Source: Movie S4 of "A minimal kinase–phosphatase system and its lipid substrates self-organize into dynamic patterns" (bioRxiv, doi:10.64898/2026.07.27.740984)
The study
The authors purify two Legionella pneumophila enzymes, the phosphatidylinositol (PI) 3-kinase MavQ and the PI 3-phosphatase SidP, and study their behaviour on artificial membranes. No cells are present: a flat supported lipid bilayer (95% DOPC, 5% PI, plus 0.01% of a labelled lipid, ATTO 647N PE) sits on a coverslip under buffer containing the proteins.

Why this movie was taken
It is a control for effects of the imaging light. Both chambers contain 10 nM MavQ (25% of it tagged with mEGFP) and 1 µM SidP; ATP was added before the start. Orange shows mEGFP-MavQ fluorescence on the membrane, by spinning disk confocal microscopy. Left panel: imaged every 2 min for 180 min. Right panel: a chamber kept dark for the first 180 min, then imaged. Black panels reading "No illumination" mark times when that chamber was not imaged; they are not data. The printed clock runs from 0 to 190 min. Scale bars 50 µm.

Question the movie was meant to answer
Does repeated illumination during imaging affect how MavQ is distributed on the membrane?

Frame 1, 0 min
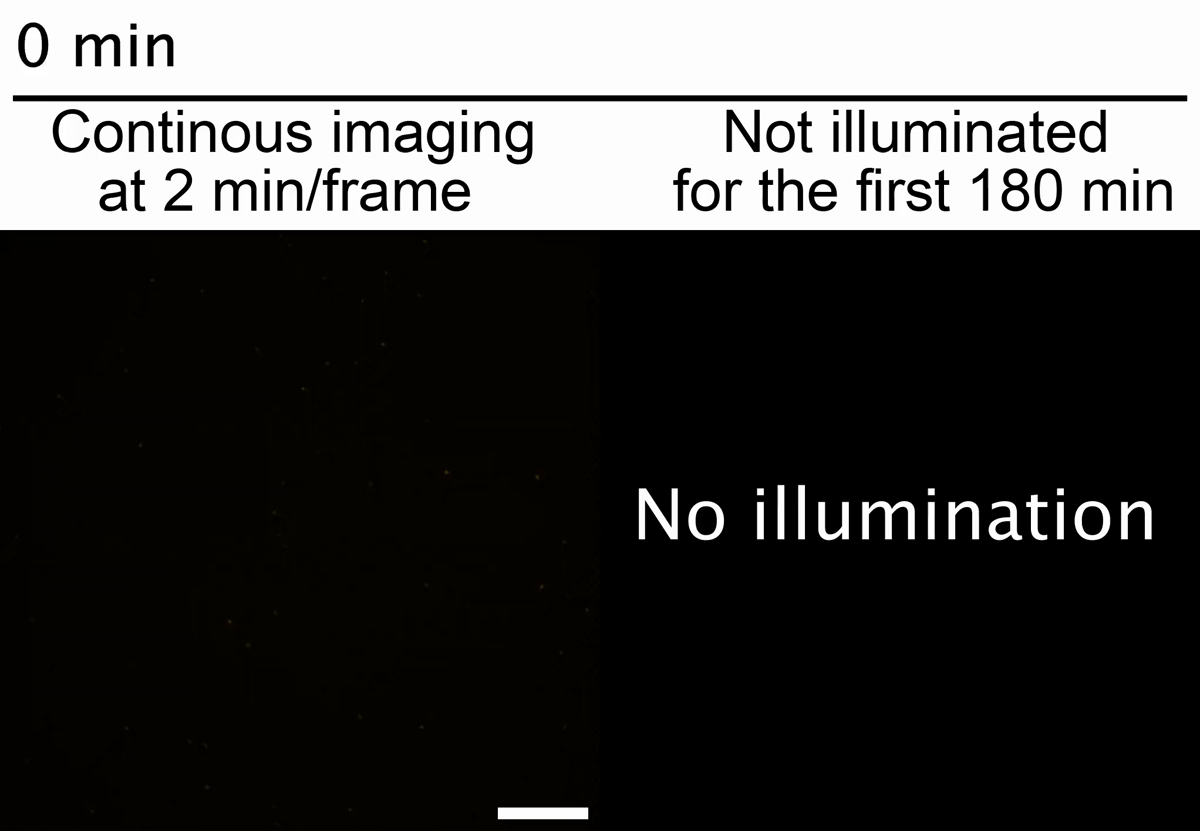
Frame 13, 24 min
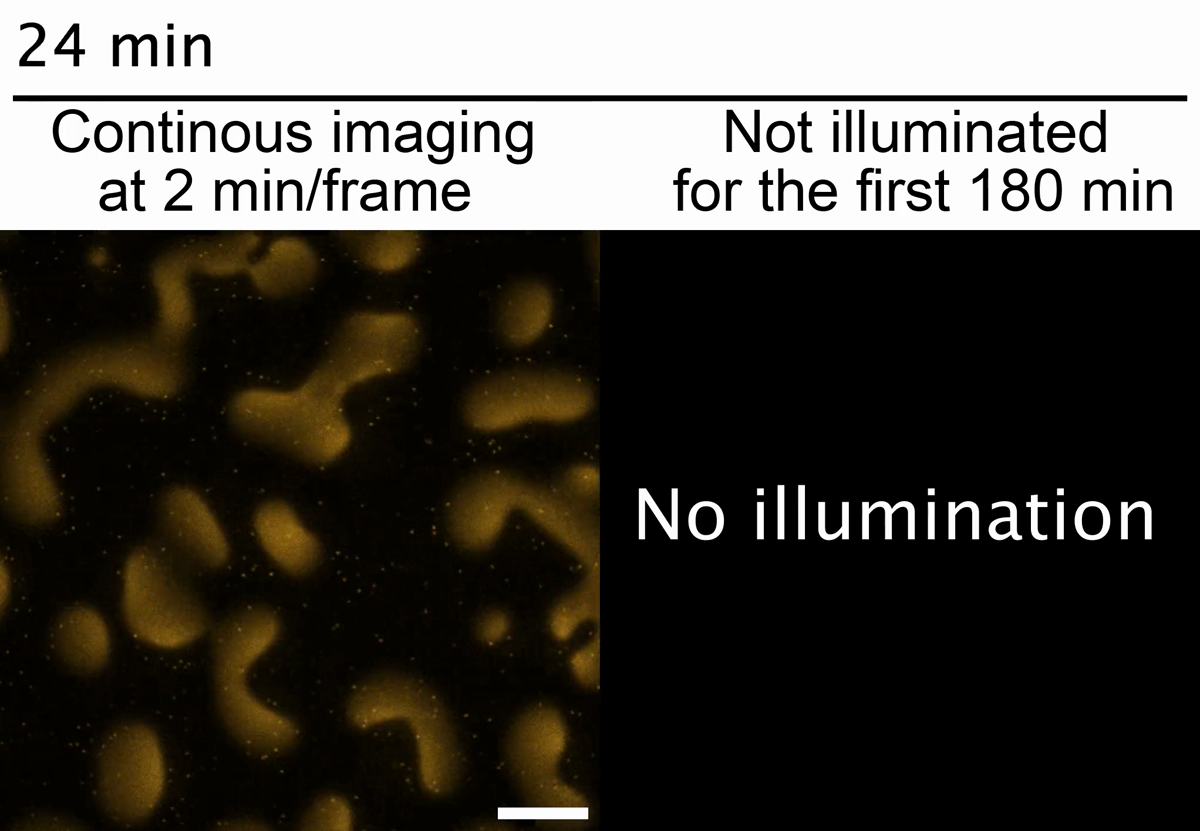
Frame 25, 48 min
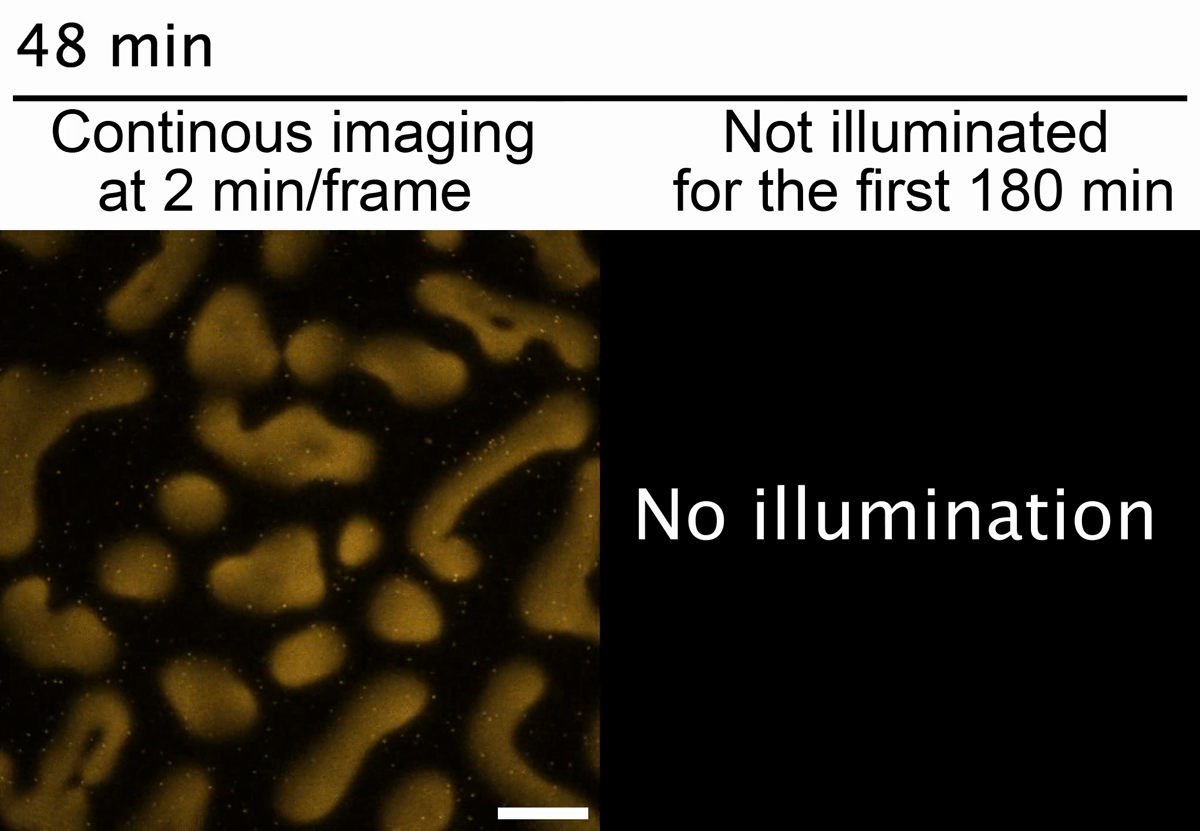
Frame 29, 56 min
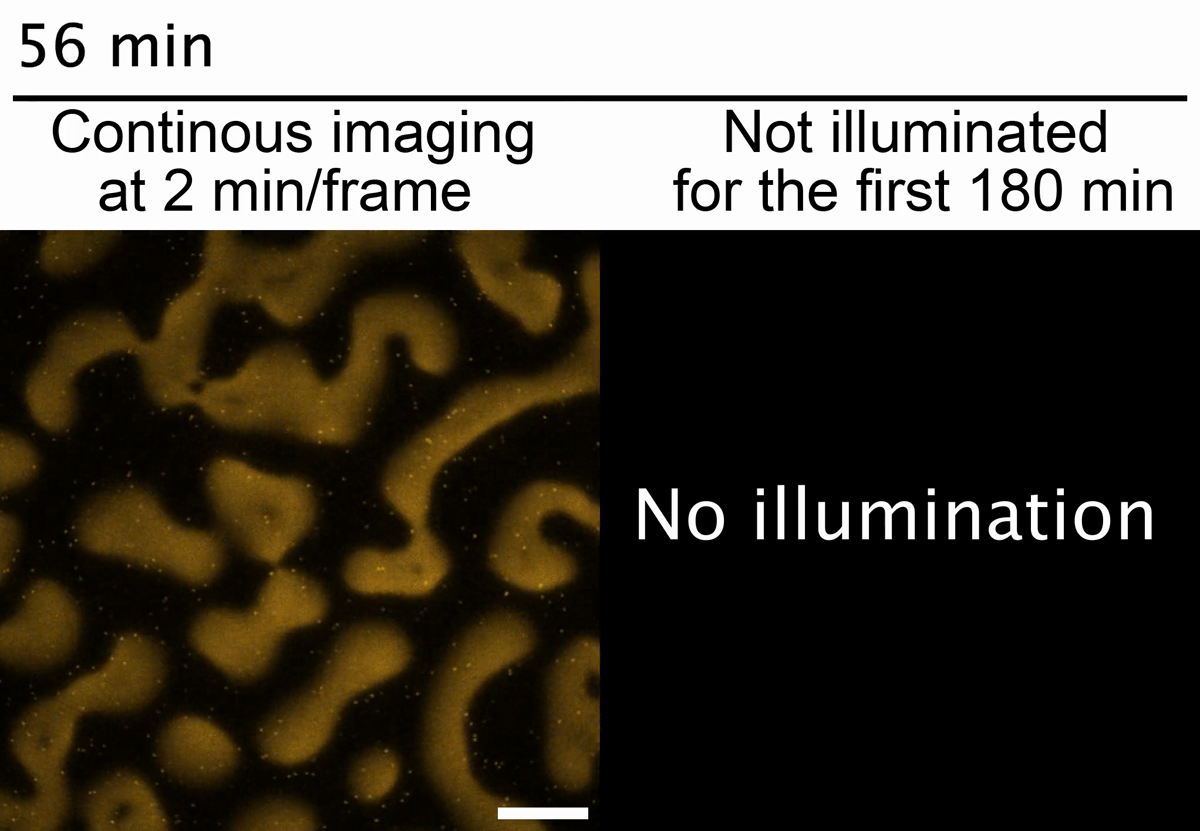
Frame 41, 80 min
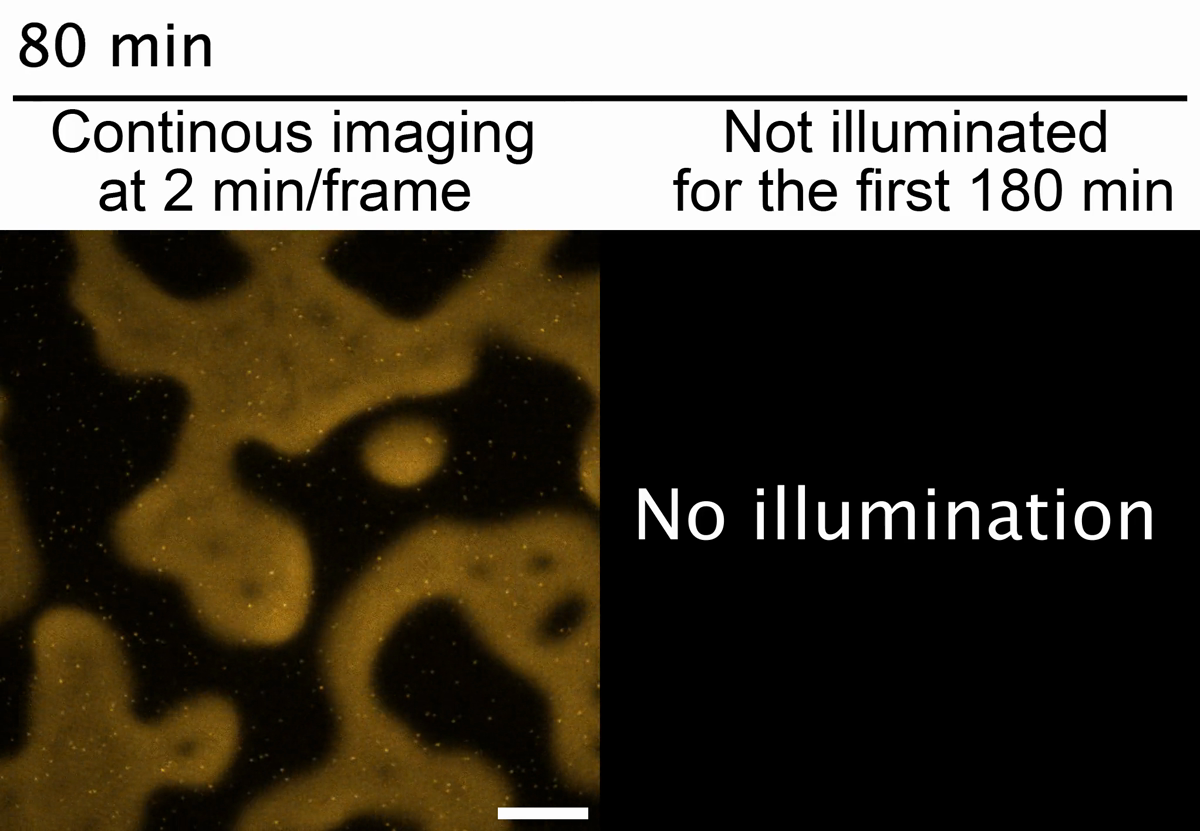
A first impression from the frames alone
MavQ pattern passes from spots to bands and hooks, to sheets full of holes, then to smooth coarsening domains. With no one adding anything, MavQ domains are compact patches at 10 min and bands, hooks and networks at about 24-58 min. At about 64-80 min they are broad sheets with many small holes, and by 92 min smooth territories without holes. Spots, stripes, holes and then domain coarsening is the order expected when one control parameter drifts slowly through a pattern-forming system; this is general theory, not shown here. In this closed chamber the drift could be SidP inactivation, ATP or ADP change, PI/PI3P conversion, or slow MavQ loading. One chamber may therefore scan a phase diagram over time. The background does not predict that patterning type would change under fixed starting conditions.

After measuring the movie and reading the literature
Enzyme patches merge, riddle with holes, then slow
With nothing added after the start, a lipid kinase on an artificial membrane goes from moving patches to joined bands, to sheets pocked with small holes, and then to smooth, slow regions; only 1 of 3 nominally identical chambers did this, and the small holes appeared in 5 of 6 chambers that reached about half coverage while still moving.

The sequence is real in this chamber. MavQ begins as dim sheets and rings (4-8 min), breaks into moving patches and short bands (10 min), joins into hooks and networks, becomes sheets with small holes (about 60-80 min), and has none from 84 min. Coverage doubles from 0.26 to 0.51, and domains minus holes fall from 2.6 to about -0.1 per 10^4 um2. Stages overlap, and spots are not first.

It is not a fixed order of the system. Only 1 of 3 nominally identical chambers shows the hole stage; the S3 and S6 ones stay at 0.14-0.25 coverage and go from patches to bands to compact domains. Pixel size is not the reason. Small holes occur in 5 of 12 patterned panels measured, always at 0.49-0.68 coverage at their peak, and earlier with more lipid or MavQ. The first reader's test, that early fixed conditions might never give holes, did not refute the idea: at 10% PI holes come by 20-30 min. These panels also age, so this is not proof.

What drifts is not known. Membrane MavQ rises almost linearly here and also without SidP, so slow loading is seen and does not need SidP to fail. Yet the S3 full system loads without spreading, then plateaus. ATP exhaustion would need about 18 turnovers per second per MavQ (calculation). SidP loss, ADP and evaporation are untested.

One variable is not enough. In 2 of 2 panels with closely matched coverage, holes are present early and absent late. I first tied this to slowing below 1 um/min. Two results go against that: S7 10 nM/5% loses small holes while edges still move at 1.6 um/min, and S6 10 nM/10x has none at 0.44-0.51 coverage while moving. Large round holes also persist in slow S7 patterns. So a second variable is likely, but it is not shown to be motion, and age is confounded with it. Nor does an islands-to-holes change near half coverage identify a specific instability.

The dark chamber tests only the end state; the hole stage has no dark control. The paper reports patches, waves and condensation, and prints perforated sheets (Fig. S4A), but its figure of this movie skips the hole interval, and the text read does not discuss holes or drift. Min proteins show related ratio-dependent switching. I rate this a modest new case of a known kind.

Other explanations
1. SidP loses activity: 25% as main cause, possible contributor. For: in the paper's map lower SidP gives more coverage and slower waves. Against: loading drift occurs with no SidP; the slowest mapped wave is 3.6 um/min (Fig. 1H) against about 0.2 here, although the speed measures differ. Untested.
2. ATP loss or ADP rise: 10%. 1 mM ATP in 100 uL is 10^5 per MavQ; exhaustion in 90 min needs about 18 turnovers/s per MavQ (calculation; turnover not measured here). Partial ADP inhibition not excluded.
3. Relaxation by merging and filling in, with fixed parameters: 35%, overlaps the main view. For: S7 holes shrink and merge into few round ones; the authors describe condensation. Against: signal doubles between 80 and 180 min (56 to 116).
4. Evaporation (chamber is open): under 10%, untested.
5. Imaging light: under 10% for the smooth end state, which the one dark chamber also shows at 180 min. For the earlier order, including holes, light is untested: 0 dark chambers seen before 180 min.
6. Plain geometry: islands turning into holes near half coverage is expected of many two-phase patterns (established knowledge), so the order does not identify a particular instability.

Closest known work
Nearest: PMC13483921, the source preprint (opened by DOI): same system, ordered change to quasi-stationary patterns, PI/MavQ/SidP maps, perforated sheets printed. Left as new: the timed small-hole stage in one unattended chamber, and its loss at unchanged coverage.
PMC8155659 (opened in passages): Min waves at low MinD/MinE, labyrinths and spots at higher; patterns coexist or switch. Same: type depends on enzyme ratio; differs: set by chosen concentration, no lipid enzymes.
PMC9470164 (opened in passages): PIP5K against phosphatase, bistable patterns, kinase density rises then plateaus; mutant domains shrink away. Same: time-dependent lipid-enzyme pattern; differs: no patches-bands-holes order in passages read.
PMC3854456 (opened in passages): Min model, no ageing sequence there.
PMC9177070 (abstract opening only): selection of Min wave modes.
Ivanov and Mizuuchi 2010, interconverting Min modes: recalled, not found by search, untested lead.

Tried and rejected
First pooled hole analysis gave no output; replaced by a closing-based detector. Coverage as sole control variable: not supported. Edge speed below 1 um/min as general trigger of hole loss: not supported (S7 10 nM/5%). ATP exhaustion: disfavoured by arithmetic. Resolution as reason for no holes in S3/S6: rejected. Detector false positives, excluded: frame 3 of this movie (8), S3 at 0-10 min, and near-uniform late S7 20 nM/10% (rising to 5.3 per 10^4 um2). Large gaps over 500 um2 are not counted as holes, which may hide a hole stage in S6 10 nM/10x. Holes are also visible, not measured, in S6 20 nM/10-20x at 30 min and 50 nM panels. Hole tracking rejected: sampling too coarse. Literature searches for drift and coarsening gave nothing relevant.

